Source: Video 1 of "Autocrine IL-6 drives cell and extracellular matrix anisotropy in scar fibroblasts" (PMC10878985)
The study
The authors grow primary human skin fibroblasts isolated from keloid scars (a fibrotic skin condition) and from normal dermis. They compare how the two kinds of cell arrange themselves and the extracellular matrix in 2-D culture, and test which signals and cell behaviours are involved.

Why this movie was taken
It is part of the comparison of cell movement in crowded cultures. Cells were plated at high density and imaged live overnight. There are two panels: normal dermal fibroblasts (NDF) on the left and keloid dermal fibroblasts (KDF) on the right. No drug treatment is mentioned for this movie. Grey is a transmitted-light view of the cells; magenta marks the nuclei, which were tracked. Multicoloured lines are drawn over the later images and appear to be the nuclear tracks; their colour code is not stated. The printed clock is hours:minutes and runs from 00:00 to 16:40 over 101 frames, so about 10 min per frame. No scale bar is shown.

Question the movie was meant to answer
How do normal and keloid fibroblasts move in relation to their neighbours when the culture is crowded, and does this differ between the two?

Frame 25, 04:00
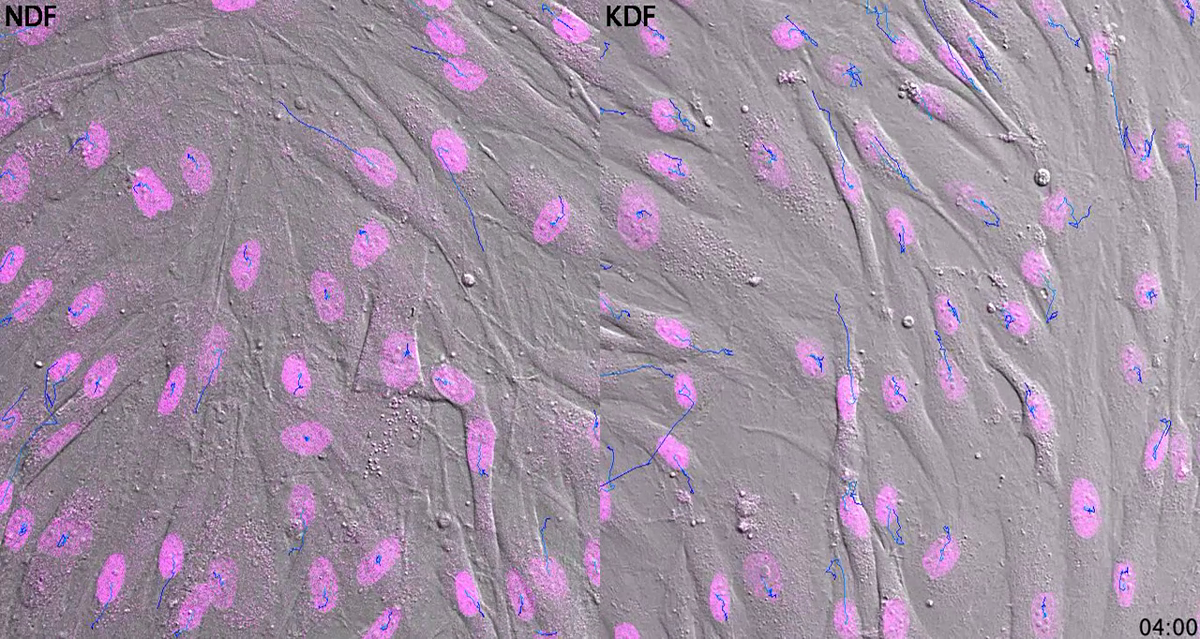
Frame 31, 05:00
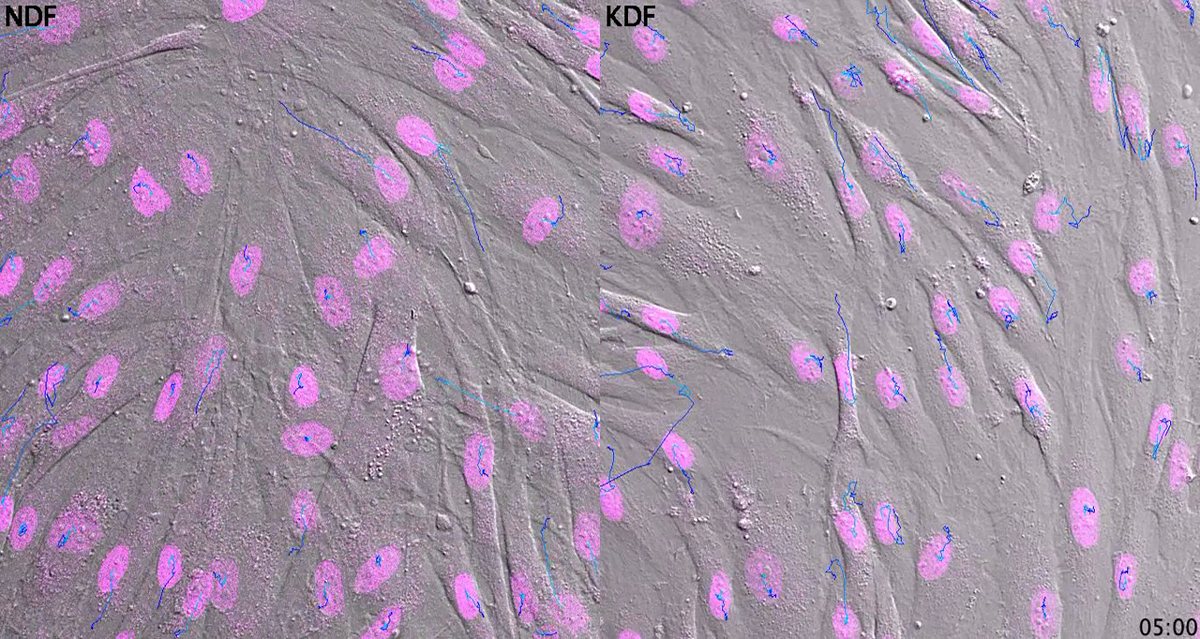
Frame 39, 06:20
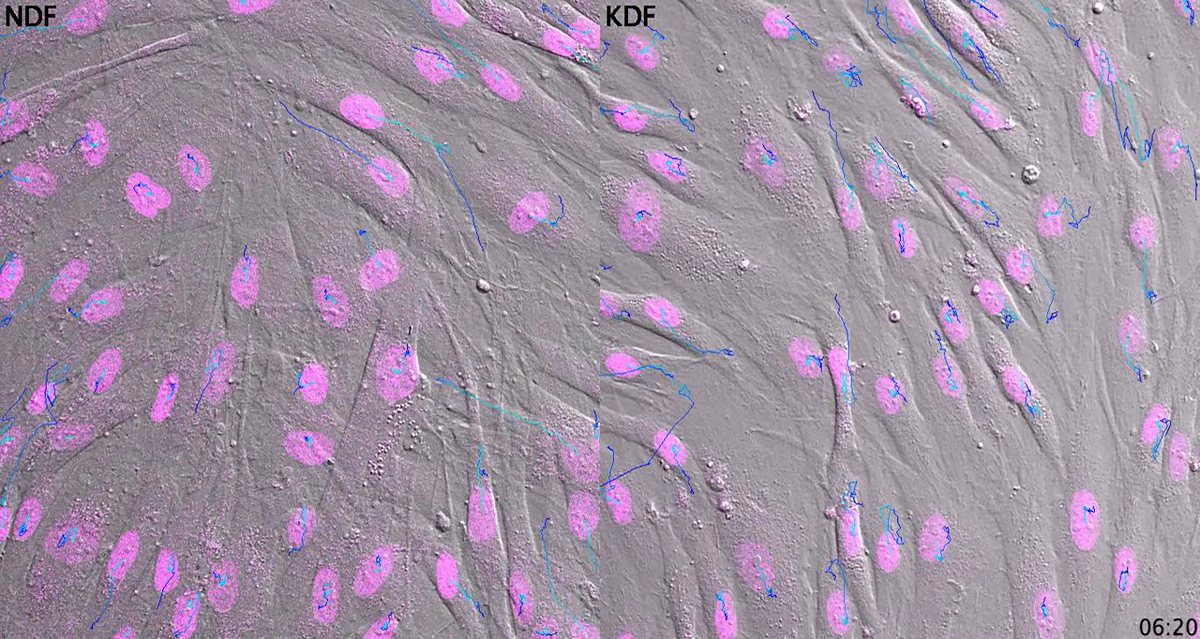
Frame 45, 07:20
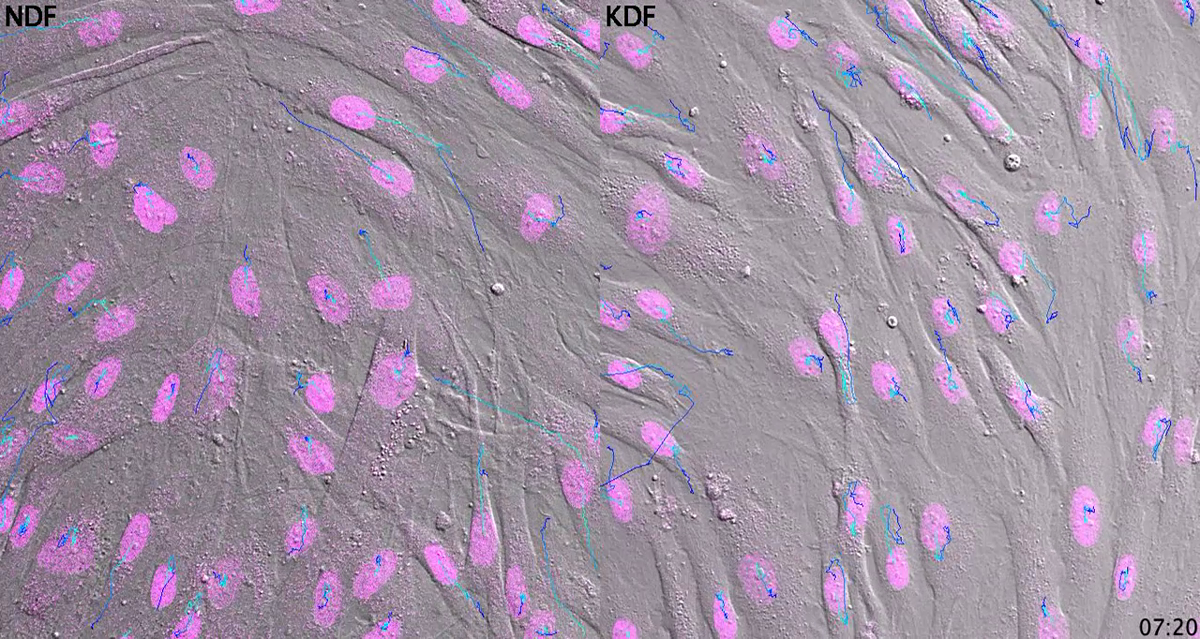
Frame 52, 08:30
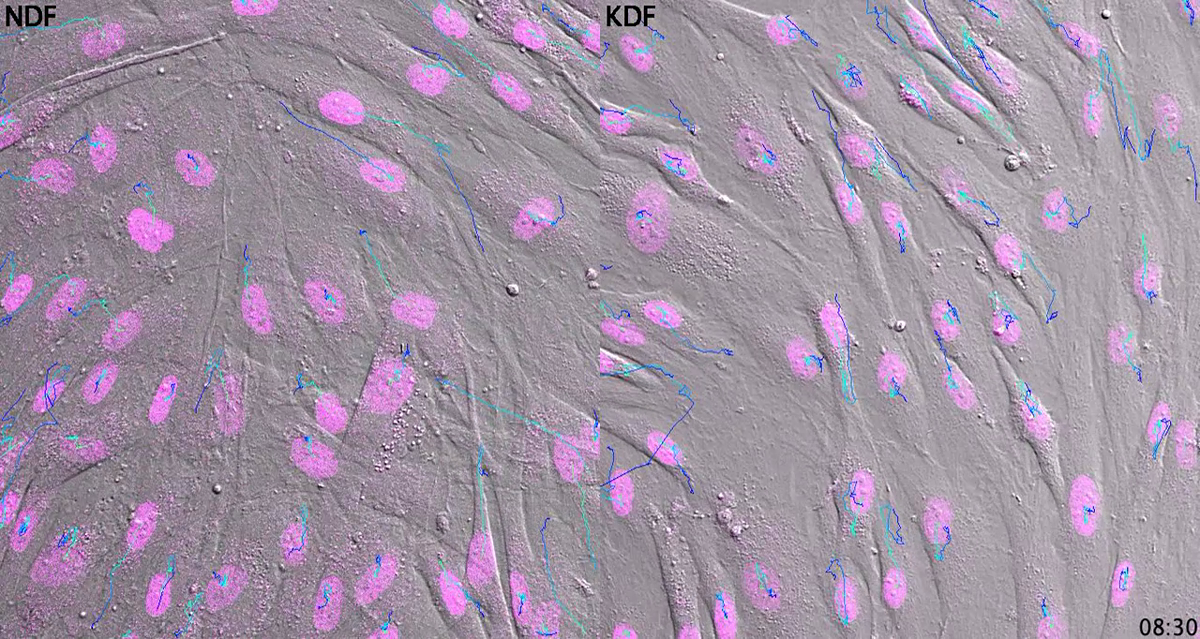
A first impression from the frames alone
Regional flow down the axis of an arch-shaped orientation pattern, resembling a comet-shaped (+1/2) nematic defect. Seen: cell edges arch over the top while cells beneath run more steeply. Several nuclei under the arch, including the large nucleus, the lobed nucleus and others above them, end lower than they began, while an elongated nucleus close by hardly moves, which argues against whole-field drift. Known: in active nematic cell layers, +1/2 defects can drive directed flow, toward the tail if activity is contractile. Inference: some of the higher normal persistence may come from the geometry of this region rather than from a cell-type property. Removing mean sheet drift would not remove such a local flow.

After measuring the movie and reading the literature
Normal skin-cell sheet drifts under an arch
In one field of normal skin fibroblasts, 43 of... most nuclei (39 of 46) end lower than they began, including all 8 tracked under an arched bundle, but the motion is not special to the arch and does not explain why normal cells move more persistently than keloid cells.

The claim needs four things: downward motion under the arch, motion that is local, a +1/2 defect, and an effect on persistence. Only the first holds cleanly.

Motion: 8 of 8 nuclei tracked from under the arch end lower, about 4.75 px/h, mostly after frame 25, and removing tracks with large steps does not change the sign.

Local: not shown. In the whole normal panel 39 of 46 nuclei and 34 of 36 texture tiles go down. The excess under the arch is not significant (p 0.12-0.37). Nuclei slow toward the bottom, but texture does not, and the keloid panel has nuclear gradients of the same sign that do not reach significance. Two-sided return flow is missing. With one arch the test is weak: a modest local flow could be missed.

The steady, fairly even texture drift raises the question of the stage. Well-matched small tiles most often shift 0 px per hour rather than 2, bottom nuclei barely move and the keloid panel drifts elsewhere, so drift of the well is unlikely to be all of it; up to about 1 px/h could be.

Defect: uncertain. Shear-corrected texture gives a +1/2 under the arch early and midway, but its core shifts by about 150 px with the correction. Nuclear axes give none at the start and one in 45% of bootstraps midway. Overlapping cells may not have one orientation at a point. Late, arched edges lie across steep ridges, consistent with overlap, but depth order is unseen.

Persistence: normal cells stay more persistent without the under-arch cells (p=0.0003), after mean drift (p=0.003) and after local neighbour flow (p=0.010-0.023). The gap narrows, so shared motion contributes, but the under-arch cells are not unusual (p=0.26). The first reader's caution that panel mean subtraction is not enough was reasonable; its attribution to this arch is not supported.

The paper draws these tracks in Supplemental Fig. 4B, where arches are visible, with one replicate per population; the passages I read do not analyse arches or drift. Tail-directed defect flow and crisscross layering are published for myoblasts (PMC10019763; PMC13594122), and two of its signs, sideways motion and accumulation, are absent here.

Best reading: sheet-wide drift in an arched, overlapping culture, partly perhaps instrumental; defect-driven flow possible, unproven. Many fields with depth imaging and a fixed fiducial would decide.

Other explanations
1. Flow driven by a contractile +1/2 defect at the arch, about 20%. For: 8 of 8 nuclei go head-to-tail; nuclear vy gradients; late crossing edges. Against: no significant excess, unstable core, no two-sided return flow: left flank 15 of 16 down, right flank 6 of 10 down with vy -0.54, but right texture columns 11 of 12 tiles down. Eight nuclei and one arch have little power.
2. Well or stage drift adding to cell motion, about 25%. For: steady rate, 34 of 36 tiles, flat profile. Steep ridges keeping their column (end within about 11 px of the start) do not exclude it, since vertical ridges cannot show vertical shift. Against: hourly shifts of well-matched small tiles peak at 0, not 2 px (392 of 2,510; median 1, mean 1.1), bottom nuclei barely move, KDF drifts in another direction, jitter correlation is weak. A part of up to about 1 px/h cannot be excluded.
3. Independent migration aligned by chance, about 5%: one field, but nuclei and texture agree.

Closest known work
Nearest: PMC10019763 (opened, passages). C2C12 myoblasts, also RPE1: flow toward the tail at +1/2 defects (350 defects), and at 14 of 15 stationary ones head cells slide over the tail into crisscross bilayers. Same: head-to-tail direction, arched lines crossing steep ones late. Differs: here one arch, no depth, nuclei move along their own axes and density does not rise under the arch. Left as new: only a single possible instance in human dermal fibroblasts.
PMC13594122 (opened, passages): primary myoblasts, flow toward the tail of +1/2 defects by PIV.
PMC7719137 (opened, passages): human skin fibroblast swirls; defects discussed for simulations, no flow around them in the passages returned.
PMC8791053 (abstract only): theory of flow around defects.

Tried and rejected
Naive structure tensor: DIC-biased, so no evidence either way. First segmentation split by drawn tracks, replaced. Registration error, redone. Sought and not found: local excess; two-sided return flow; motion across the nuclear axis (cos2 +0.37 under arch, +0.43 NDF, +0.46 KDF); accumulation under the arch (8.0 falling to about 7); arch-driven persistence. Ridge tracking has poor steps (minimum NCC -0.03 to 0.49). Ridge-edge crossing was judged by eye, not quantified.

